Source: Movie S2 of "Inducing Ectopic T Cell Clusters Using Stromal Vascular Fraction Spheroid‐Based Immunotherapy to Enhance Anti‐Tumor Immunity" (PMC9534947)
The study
The authors culture stromal vascular fraction (SVF) cells from mouse adipose tissue, grow them as three-dimensional spheroids about 200 µm across, and test them alone or with dendritic cells as a possible support for T cell responses against melanoma in mice.

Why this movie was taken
It is the experimental arm of a cell migration assay in a chemotaxis slide; a separate movie is the control with no cells on the left. SVF spheroids were loaded in the left chamber and mouse splenocytes in the right chamber. The observation area between them was filled with type I collagen (1.5 mg/ml). Images are greyscale, apparently transmitted light, with no fluorescent marker described. Live imaging covered 24 h of incubation; the frame interval is not stated and no clock is printed. There is a scale bar at lower right, but its label is cut off.

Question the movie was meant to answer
Do SVF spheroids affect the position or movement of splenocytes across the collagen, and if so, how?

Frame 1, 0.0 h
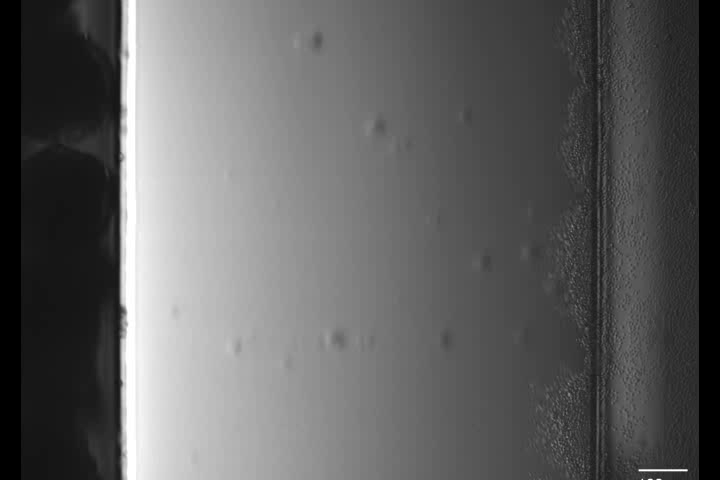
The system is a two-chamber chemotaxis assay in which adipose stromal cells may signal to immune cells across a type I collagen gel. The SVF spheroids probably account for the dense, light-blocking masses in the left chamber, where stromal, vascular and resident immune cells would be packed too thickly to resolve. Splenocytes, a mixture rich in B and T lymphocytes with fewer myeloid cells, fill the right chamber as small, round, refractile cells. Without a marker, these subsets cannot be told apart.

In other work, adipose stromal cells secrete chemokines such as CXCL12 and CCL2. If these spheroids do so, the factors should diffuse through the gel within hours, and splenocytes with matching receptors could polarise and crawl amoeboid-fashion through its pores toward the source. The experiment tests whether the splenocytes advance, stay put or retreat.

At the start, the splenocytes are still confined to their own side, but they are not all behind the chamber border: dense, scalloped groups already sit just inside the observation area. Loading flow or an uneven gel edge probably put them there, though migration before imaging is possible. The gel beyond is almost empty, with only scattered blurred bodies of uncertain identity, so any later advance must be measured from this uneven front.

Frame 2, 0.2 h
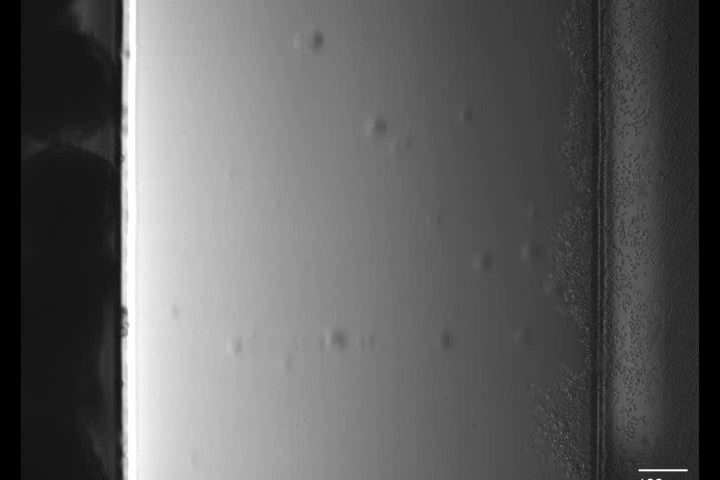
The splenocytes have not yet made a measurable advance: over these roughly 12 minutes their scalloped front keeps the same reach and the gel ahead of it gains no cells. In the front and in the right chamber, the cells lose their bright rims while their dark bodies show more clearly, and almost nothing becomes lighter. Such a one-way change suggests that the movie keeps the darkest value reached at each point, so cells that only jiggle or settle would erase their own bright rims. This is therefore no evidence of activation or polarisation, and the display could not show cells leaving the front.

In other work, motile T cells cover several micrometres per minute in collagen, so a fast, directed response could already have begun to show. Its absence is still weak evidence, because a small chemokine would probably need an hour or more to diffuse across a gap of this size, and freshly loaded splenocytes may need time to polarise.

The blurred bodies in the gel keep both their light and dark halves in place, so they are probably debris, gel defects or immobile cells rather than early migrants. No cells leave the spheroid side for the gel.

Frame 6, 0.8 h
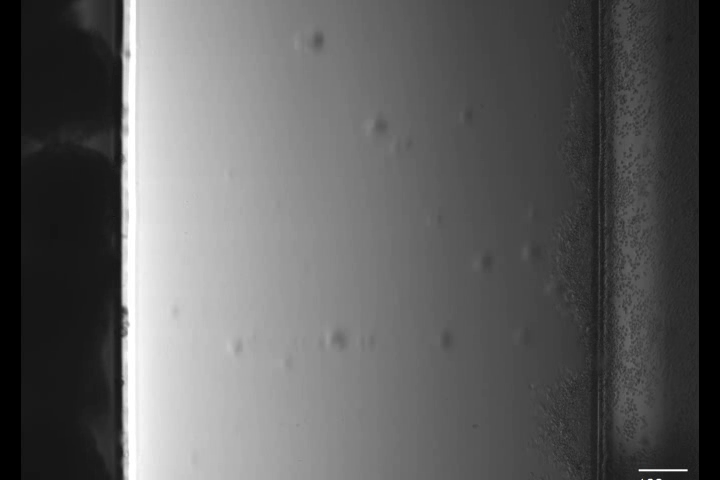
The splenocytes are moving about within their own side but still not advancing toward the SVF spheroids. Over about 36 minutes, the packed front reaches no farther and no new cells appear in the gel ahead of it.

In the right chamber, the dark cells seem to pass from an even scatter into small clusters and strings. Because points in the movie get darker but hardly ever lighter, a cell that shifts leaves its earlier position on view. The clusters are therefore probably the summed positions of cells that drift, settle or crawl over the chamber floor, and they are not evidence that lymphocytes stick together.

The refractile front turns finer and fainter for the same reason: each small movement of a packed cell replaces a bright rim with a dark body. The front cells are thus jostling in place, although active crawling and passive settling look alike here.

Any spheroid signal has not yet produced visible directed movement; it may still be building up across the gel. Between the spheroids, the lighter spaces have begun to shrink, which shows only that something dark moved into them.

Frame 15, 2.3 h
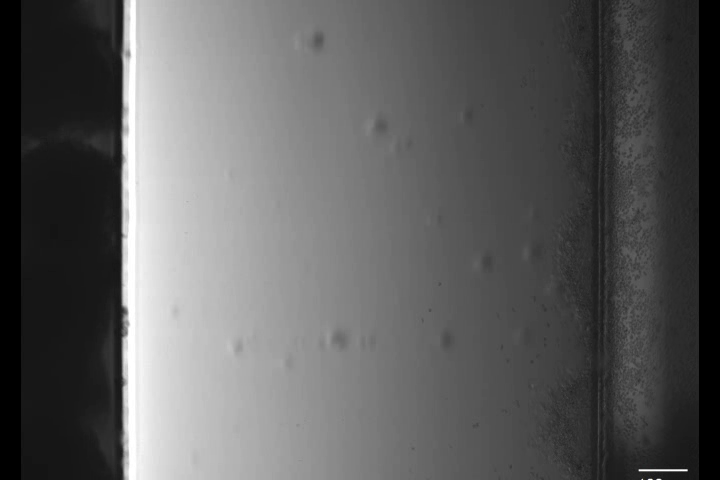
Individual splenocytes now crawl into the collagen ahead of the crowd, the first movement toward the SVF spheroids. Small, dark, cell-sized marks appear from about 1.5 h, mostly beside and ahead of the recess between the two lower groups, with very few in the upper gel. One in the lowest gel lies about 40% of the way across by 1.7 h.

A mark that stays is not necessarily a cell that stays. The display keeps every dark position, so a moving cell leaves a row of footprints, and only the newest marks show where cells are now. Two to five new marks appear per frame, about every 10 minutes, and beside the recess some follow one another at crawling distance. A few roaming cells could thus explain much of what looks like a growing scatter. Entry from other depths is also possible.

The packed front still seems intact, but it could lose cells without the display showing it. This is dispersal of single cells rather than a collective advance.

The timing would suit a chemokine gradient that took an hour or more to build, but it does not prove attraction. No cells leave the spheroid side for the gel.

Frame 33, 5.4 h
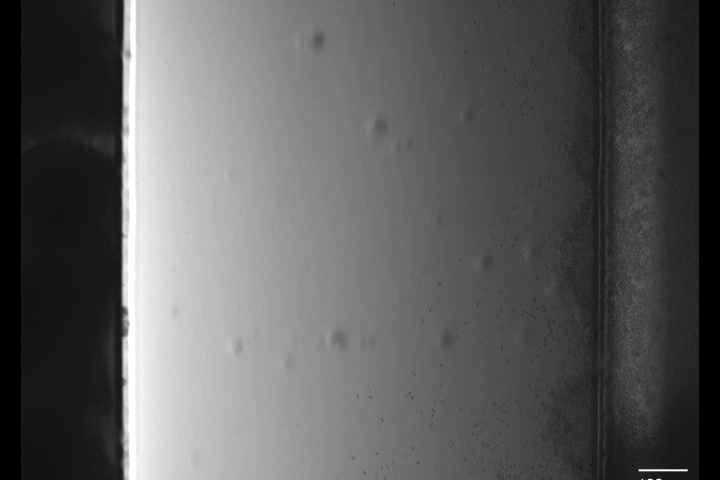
More splenocytes are now roaming the collagen, and they reach farther toward the SVF spheroids. New marks spread from the recess between the two lower groups to more of the border, with some deeper in the upper gel by about 3.4 h. The deepest lie in the lowest gel, where one cell is about halfway across by 2.9 h and others add marks just behind it until 5.4 h.

Each added mark is a cell's position in one frame, and older marks stay on view. Where cells are sparse, successive marks lie close enough to be linked into paths. Taking the scale bar as 100 µm, which makes the gel about 1 mm wide, these cells shift by roughly 2 µm per minute between frames. Their turning, irregular paths fit amoeboid crawling through the pores and argue against steady seepage, which would carry cells in parallel.

In the right chamber, the gaps fill as moving cells darken them, so this need not mean more cells.

A spheroid chemokine could draw these cells, but random dispersal from a crowded source would also move them this way. The uneven advance may reflect local gel structure or signal differences. No cells leave the spheroid side for the gel.

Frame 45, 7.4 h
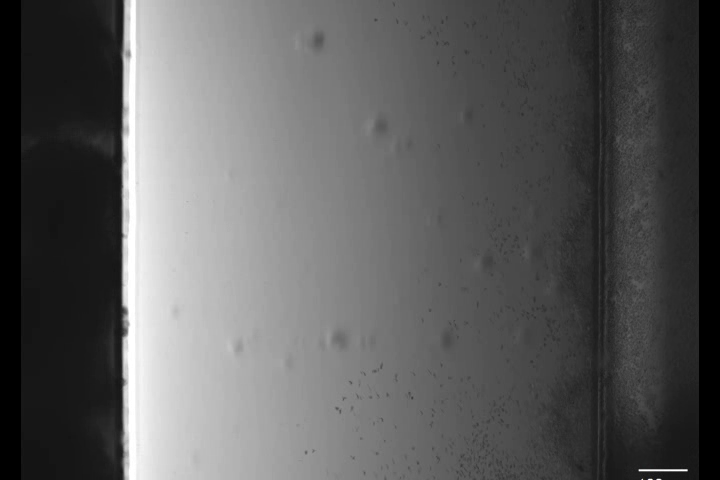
Splenocytes are crawling deeper into the collagen as single cells. In the lowest gel, a leading cell passes the midpoint and is roughly 60% of the way to the spheroid side by 7.0 h; the close pair of marks there probably comes from one cell seen in successive frames.

The growing group in the upper gel also looks less like a crowd than like a few wandering cells. From about 6.0 h one series of new marks leads step by step toward the spheroids, advancing about 150 µm by 7.4 h if the scale bar is 100 µm. Such a path shows that cells can reach this region by crawling through the gel, without having to enter from above or from another depth.

Linked cells here move at about 2.3 µm per minute between frames. Only slightly more than half of their steps point toward the SVF side, so the paths look mostly random. Earlier marks persist because the display keeps them; they neither prove nor exclude long pauses. The sparser middle gel argues against a uniform front.

Deeper penetration is compatible with a spheroid attractant, but randomly turning cells that start from a crowded side would also get this far. No cells leave the spheroid side for the gel.

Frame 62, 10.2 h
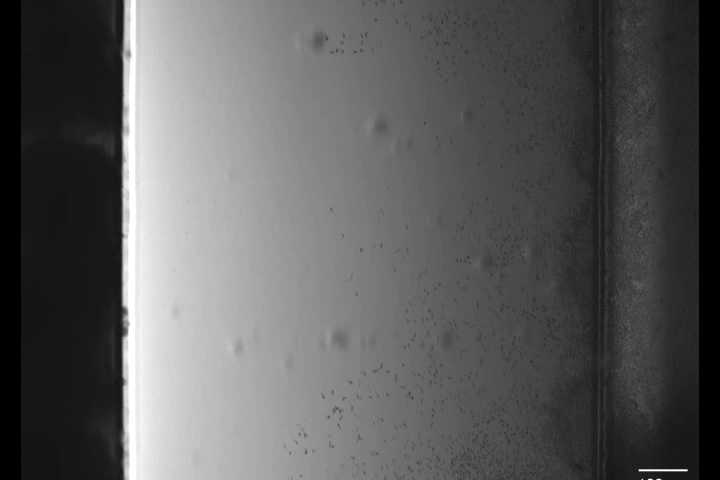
The splenocytes are filling in the lagging parts of the gel, so single cells have now gone past the midpoint at upper, middle and lower levels. In the upper gel, the outlying group that appears from about 8.4 h is best read as the trail of one or very few cells. Successive marks run toward the SVF spheroids until 8.7 h, nearly 60% of the way, and then loop and turn back toward the splenocyte side by about 10 h.

The sparse middle gel follows late, with new marks successively farther out from about 9.1 h until they pass the midpoint at 10.2 h. The lowest gel mainly fills in, and its leading cell gains only a little ground, to about two-thirds of the way.

A cell that comes within a few hundred micrometres of the spheroids and then turns round is not following a steep, compelling gradient at that moment. Linked cells keep moving at about 2 µm per minute, with 53% of their steps toward the spheroids, close to a random walk. Marks with unchanged position and shape are retained by the display and do not mean trapped cells.

A weak attraction remains possible, as does undirected spread from the crowded side. The last third of the gel shows no clear arrivals.

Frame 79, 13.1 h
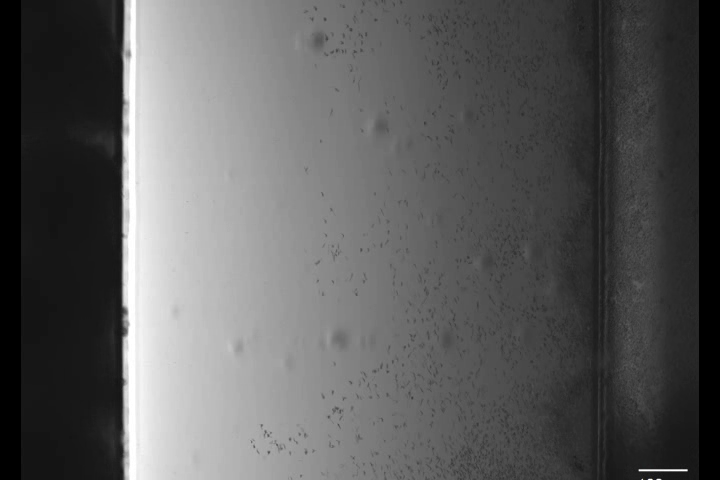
Splenocytes have entered the last third of the gel, reaching about three-quarters of the way to the SVF spheroids. In the lowest gel, new marks step outward until 11.1 h, fall back by 12.1 h, then come forward again by 12.9 h. The patch of marks there is therefore probably one cell, or very few, roaming back and forth over about 80 µm rather than a group that gathers.

The middle gel gains marks beyond its midpoint, many of them returning to the same neighbourhood. In the upper gel, a cell adds marks at or just beyond the former leading edge from about 12.6 h. Each region therefore depends on the wandering of a few leading cells, which explains its separate schedule.

New marks keep coming at roughly twice the early rate, so more cells are moving in the gel than before. The total on view overstates this, because it adds up all earlier positions. Newcomers that seem to settle near earlier arrivals are often the same cell revisiting its surroundings; shared permissive paths through the collagen could add to the effect.

Continued penetration fits a spheroid attractant, but the reversals show that undirected movement is a large part of it. No cells leave the spheroid side for the gel.

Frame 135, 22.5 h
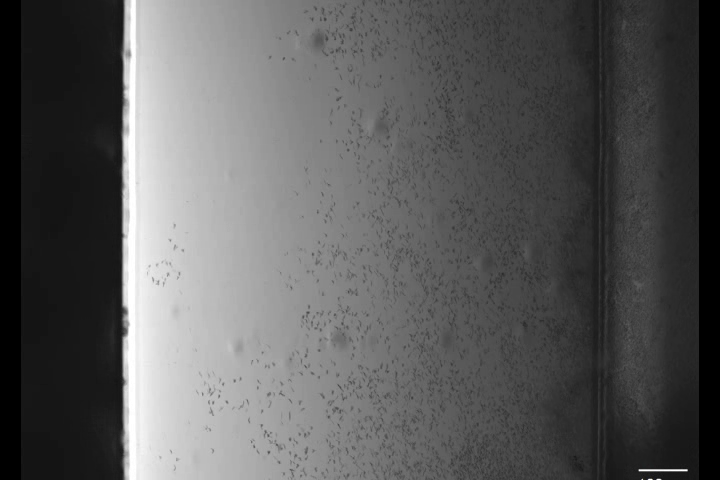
At least one splenocyte has probably crossed the gel to the SVF spheroids. In the lowest gel, cells move ahead of the old leaders from about 14.5 h. From about 16.8 h a series of faint marks, probably one cell partly out of focus, leads on from these leaders at 75–80% of the way and then along the spheroid side, at about 2.5 µm per minute if the scale bar is 100 µm. It becomes sharp at 19.0 h, close to the SVF chamber.

The cluster that then seems to grow there is mostly this cell's trail: about one new mark appears per frame, each a short step from the last, and the path loops within some 150 µm until 22.5 h. Staying near the spheroids for hours would suit a strong local signal, but a single cell is weak evidence. A cell leaving the SVF side now seems unlikely, because the path leads in from the gel. From about 21.5 h a second site of new marks appears near the border in the lowest gel.

The middle gel gains a compact group from about 18.3 h, and two marks bring the upper gel to two-thirds at 18.0 h. New marks rise to nearly 40 per frame, so recruitment continues, but most of the last third remains empty. Attraction and random spread from a crowded source could both contribute.

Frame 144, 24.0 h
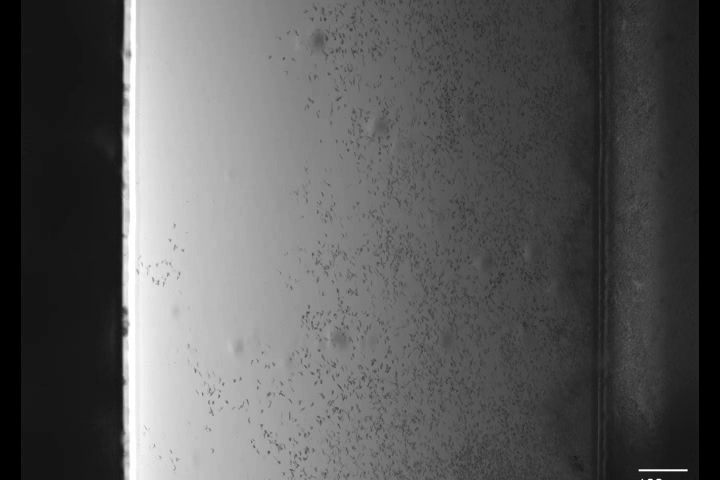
The splenocytes are still moving at the end of the 24 h assay, and a few of them keep exploring the gel next to the SVF spheroids. The cell beside the SVF chamber adds steps until it reaches the border at about 23.7 h, which fits a splenocyte completing its crossing better than a cell emerging from that side. In the lowest gel, another leading cell moves to about 86% of the way across at 22.8 h, then turns back a little. A second site near the border gains a few marks, up to about 95% of the way.

The upper gel also gains a patch ahead of its lagging edge, but its last third remains almost empty.

Linked cells still move at about 1.8 µm per minute, so the population has not come to rest. Just under half of their steps now point toward the spheroids, which gives no sign of stronger guidance with time. The crowded marks behind them are largely past positions, kept by the display.

Overall, deep invasion by motile, frequently turning cells is compatible with a weak spheroid attractant, with spheroid factors that simply make splenocytes move more, or with dispersal from a crowded side. The spheroid-free control bears on the last of these; separating the first two would need paired tracks or a chemokine-receptor block.

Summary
Splenocytes start beside a type I collagen gel, with SVF spheroids on its far side. Any factors the spheroids secrete could diffuse across and guide or stimulate splenocytes in the pores, but the movie does not show these signals.

Points in this movie get darker and almost never lighter, so it appears to keep the darkest value reached at each place. A moving cell therefore leaves a trail of footprints, and the number of marks is not the number of cells. From 0 to 0.8 h, the splenocytes jostled on their own side and the front did not advance. Single cells entered the gel from about 1.5 h. They passed the midpoint in the lowest gel by 7.4 h and in upper, middle and lower gel by 10.2 h, and reached about three-quarters of the way across by 13.1 h. At least one probably reached the spheroid side by 19.0 h and roamed there until the end, while the last third of the upper gel stayed almost empty.

Where marks can be linked, cells move at about 2 µm per minute between frames (taking the scale bar as 100 µm) and turn often. The population spreads by single-cell crawling, not as a sheet.

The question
This movie and its control answer the question partly. With SVF spheroids opposite, splenocytes invade the collagen throughout 24 h. In the control with no cells on the left, a patch of splenocytes lies in the gel from the start but hardly spreads: the same count finds about 220 new marks, against about 2,900 here over an equal number of frames. There is no sign of repulsion. SVF spheroids are therefore associated with much more splenocyte movement and deeper invasion. However, this is one field of each kind, the splenocytes were not loaded alike at the gel edge, and the control's frame interval is not stated.

Attraction is less clear. In paths of ten or more positions, 53% of steps and 76% of net displacements point toward the spheroids, a drift of about 0.25 µm per minute on a speed of about 2. Steps back over a cell's own trail are partly hidden, which would inflate this drift, and the control has too few paths to compare. Increased motility with weak or no guidance fits as well as chemotaxis does. In other work, CCL21 without a gradient makes naive T cells move at random, and a CCL21 gradient directs them [PMC10562802].

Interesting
1. Wandering with turns: in the upper gel, what seems to be one cell comes nearly 60% of the way across by 8.7 h, then turns back. This suggests a shallow gradient, poor sensing or plain random search. I am fairly sure of the turning, less of cell identity where paths are crowded. Raw frames without accumulation, and the same spheroid factors applied uniformly, would test it.

2. A cell beside the spheroids: the cluster at the SVF border from 19.0 h is mostly the looping trail of one cell, and faint marks lead to it from the lowest gel from about 16.8 h. It lingers within about 150 µm for hours. I am fairly confident that it came across the gel, but retention by a local signal is only a guess. Differently labelled SVF cells and splenocytes would settle the origin.

3. Narrowing gaps between spheroids: the lighter spaces between the dark masses shrink throughout, although traces remain at 24 h. Fusion or spreading could do this, but in a display that only darkens, small movements would too. My confidence in fusion is low. Raw images, with spheroids labelled in two colours and viewed through their depth, would test it.

